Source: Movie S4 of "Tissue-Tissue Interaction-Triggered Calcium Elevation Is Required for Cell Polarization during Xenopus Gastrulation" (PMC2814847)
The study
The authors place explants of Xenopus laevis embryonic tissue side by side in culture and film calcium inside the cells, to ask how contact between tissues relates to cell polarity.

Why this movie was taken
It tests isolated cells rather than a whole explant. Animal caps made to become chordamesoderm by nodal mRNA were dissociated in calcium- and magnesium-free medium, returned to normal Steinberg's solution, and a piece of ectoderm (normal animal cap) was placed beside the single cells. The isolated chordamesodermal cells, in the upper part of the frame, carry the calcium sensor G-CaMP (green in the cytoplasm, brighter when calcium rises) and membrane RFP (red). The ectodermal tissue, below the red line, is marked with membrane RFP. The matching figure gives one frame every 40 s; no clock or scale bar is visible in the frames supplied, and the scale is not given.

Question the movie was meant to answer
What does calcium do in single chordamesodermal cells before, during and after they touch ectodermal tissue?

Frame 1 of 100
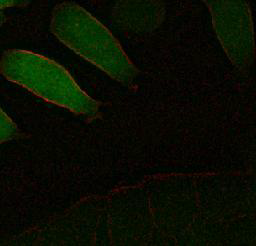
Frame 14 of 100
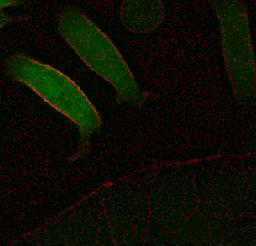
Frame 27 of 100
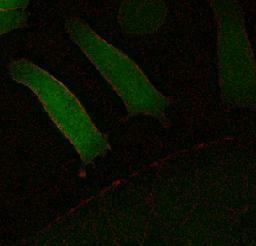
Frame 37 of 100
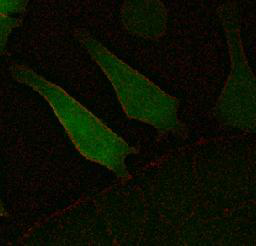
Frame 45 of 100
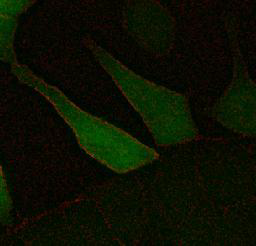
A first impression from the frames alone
Ectodermal contact and repolarization proceed without a detectable calcium flash. Seen: both cells reach the ectoderm (about frames 37-45), join each other (54-63), and the second cell changes its axis (74-91), with no abrupt whole-cell G-CaMP rise in any sampled frame. From the earlier notes: chordamesodermal explants meeting ectoderm flash conspicuously with the same sensor. Inference: touch may not be sufficient, and flashes may need tissue-level load, cell number or coupling between chordamesodermal cells. Protrusive repolarization may also be separable from large calcium transients. Few cells and sparse frames leave rare or brief events possible.

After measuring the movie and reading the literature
Few cells touch ectoderm without a calcium flash
In 2 of 2 frog embryo cells followed as they touched neighbouring tissue, no calcium flash was seen in frames taken to be 40 seconds apart, a result the source paper already reports with more cells; one of the two then turned its long axis, but not towards the alignment that the paper links to calcium, and neither stayed single for long after touching.

Missing tests come first. Nothing in the supplied movies shows that these dissociated cells could flash, no fast imaging was done and calcium was not blocked. The finding can therefore be only an absence in sampled frames.

That absence is confirmed in 2 of 2 cells. In tissue, chordamesoderm cells meeting ectoderm flash, and the authors link this to cell alignment. Here each cell touches ectoderm around frames 36-43, and neither brightens by more than 10% in any frame. In the ratio of the two cells, a simulated 20% flash in cell 1 is always found; in the raw separate traces this holds only from about 60%, with 76-98% recovered at 30%. Flashes in S1 and S2 are +60% to more than fivefold, so comparable ones would be seen if they fell on a frame. The paper says they last only 10-20 s and some may be missed.

The movie is weaker as a single-cell test than it looks. Cell 1's tail meets a neighbour by about frame 45, and the two cells join by frame 47. Each is single on ectoderm for only some 3-6 minutes, when tissue rates predict at most about 0.2 events. Over the whole 41 minutes, none is expected 29-71% of the time. The weight lies in the paper's count of one rise in 26 cells. That is far below the boundary rate I read from Fig 1B, but compatible with chordamesoderm left without a neighbour.

Several measurements did not fit a perfectly flat signal. The right-hand cell brightened 15-22% before contact. Cell 2 drifted upwards late, as did a round cell away from the group. A joint peak at frame 68 appears only after dividing by ectoderm. None is a flash of the control kind.

The second inference is not supported. One of the two cells turned, from about 64 to 11 degrees from the border, ending nearly parallel. The polarity tied to calcium is perpendicular alignment of many cells. Cell 1, which shares the junction and the contact, did not turn likewise. Adhesion, crowding or movement of the ectoderm could explain it; none was tested. In leading-edge mesoderm, transients are reported to be required for polarized lamellipodia.

Verdict: the calcium result is already the stated result of Fig 2A and Movie S4. What is left is one undescribed change of axis. The next test is a needle push or ionophore on truly single cells, imaged every few seconds.

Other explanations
1. Flashes fell between frames. The paper says G-CaMP signals last only 10-20 s and 40 s sampling may miss some. Strong for these 2 cells (about 0.3 that at least one was missed). Against it as a full account: flashes were caught in S1/Fig 1A at 40 s; S2's interval is not separately stated.
2. Dissociation (30 min in calcium/magnesium-free medium) left cells unable to respond. No positive control on isolated cells is described, and the paper assumes isolation had little effect. Cells crawl, adhere and form junctions, which shows health, not calcium competence. About 0.25.
3. Sensor too dim or saturated. Not saturated, and flashes of S1/S2 size (+60% or more) would be seen; sensor response in these particular cells is untested. About 0.05.
4. The cells were not single. True for most of the post-contact time. It weakens this movie as a single-cell test, although a chain of at least three also shows no flash in the cells measured.
5. Geometry: single cells may not be wedged under ectoderm. Compatible with the paper's mechanical model; not measured here.
6. For the axis turn: crowding or the new junction rather than ectoderm. Cell 1, also in contact and sharing the same junction, does not turn likewise, which speaks against both ectoderm contact and junction alone as sufficient. About 0.6 for crowding or junction; inference.

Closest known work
Nearest: PMC2814847 (source, opened): same movie, same absence of a calcium rise, 1 of 26 cells. Left as new: only a measured trace with sensitivity, the short time the filmed cells are single, and one cell's axis turn.
PMC2223072 (opened passages): chordamesoderm polarity (EB3 movement, perpendicular alignment) needs contact with a different tissue; tissue scale, no single-cell calcium test in the passages read.
PMC5799360 (opened passages): in leading-edge mesoderm, transients of 180-210 s, mostly in single cells within the tissue, are reported to be required for polarized lamellipodia. This points against a general calcium-free protrusive polarity, but in another mesoderm and with a ratiometric sensor.
PMC7567069 and PMC4552721 (search listings only, not opened): contact inhibition of locomotion in Xenopus mesendoderm and neural crest, a possible frame for the turn.

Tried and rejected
Slow late rise of cell 2 as contact signalling: rejected as specific, since the round cell also rises and interior red also changes; the round cell's outline is itself unsteady, so it is a weak control. Joint peak at frame 68 after dividing by ectoderm: raw traces are low there. Right-hand cell at frames 21-23: real at 15-22% but before contact and during a change of outline; calcium and thickness or focus cannot be separated. Patch maximum +32% at frame 15: no visible focal event. In the main movie the second patch test peaks at +32% in the right-hand cell (frame 21). First S1/S2 detector probably picked up moving edges and was replaced. Frame interval not measured independently: 40 s is from the legend, and Fig 2A was matched by eye only. Five searches listed no other single-cell test of this contact.

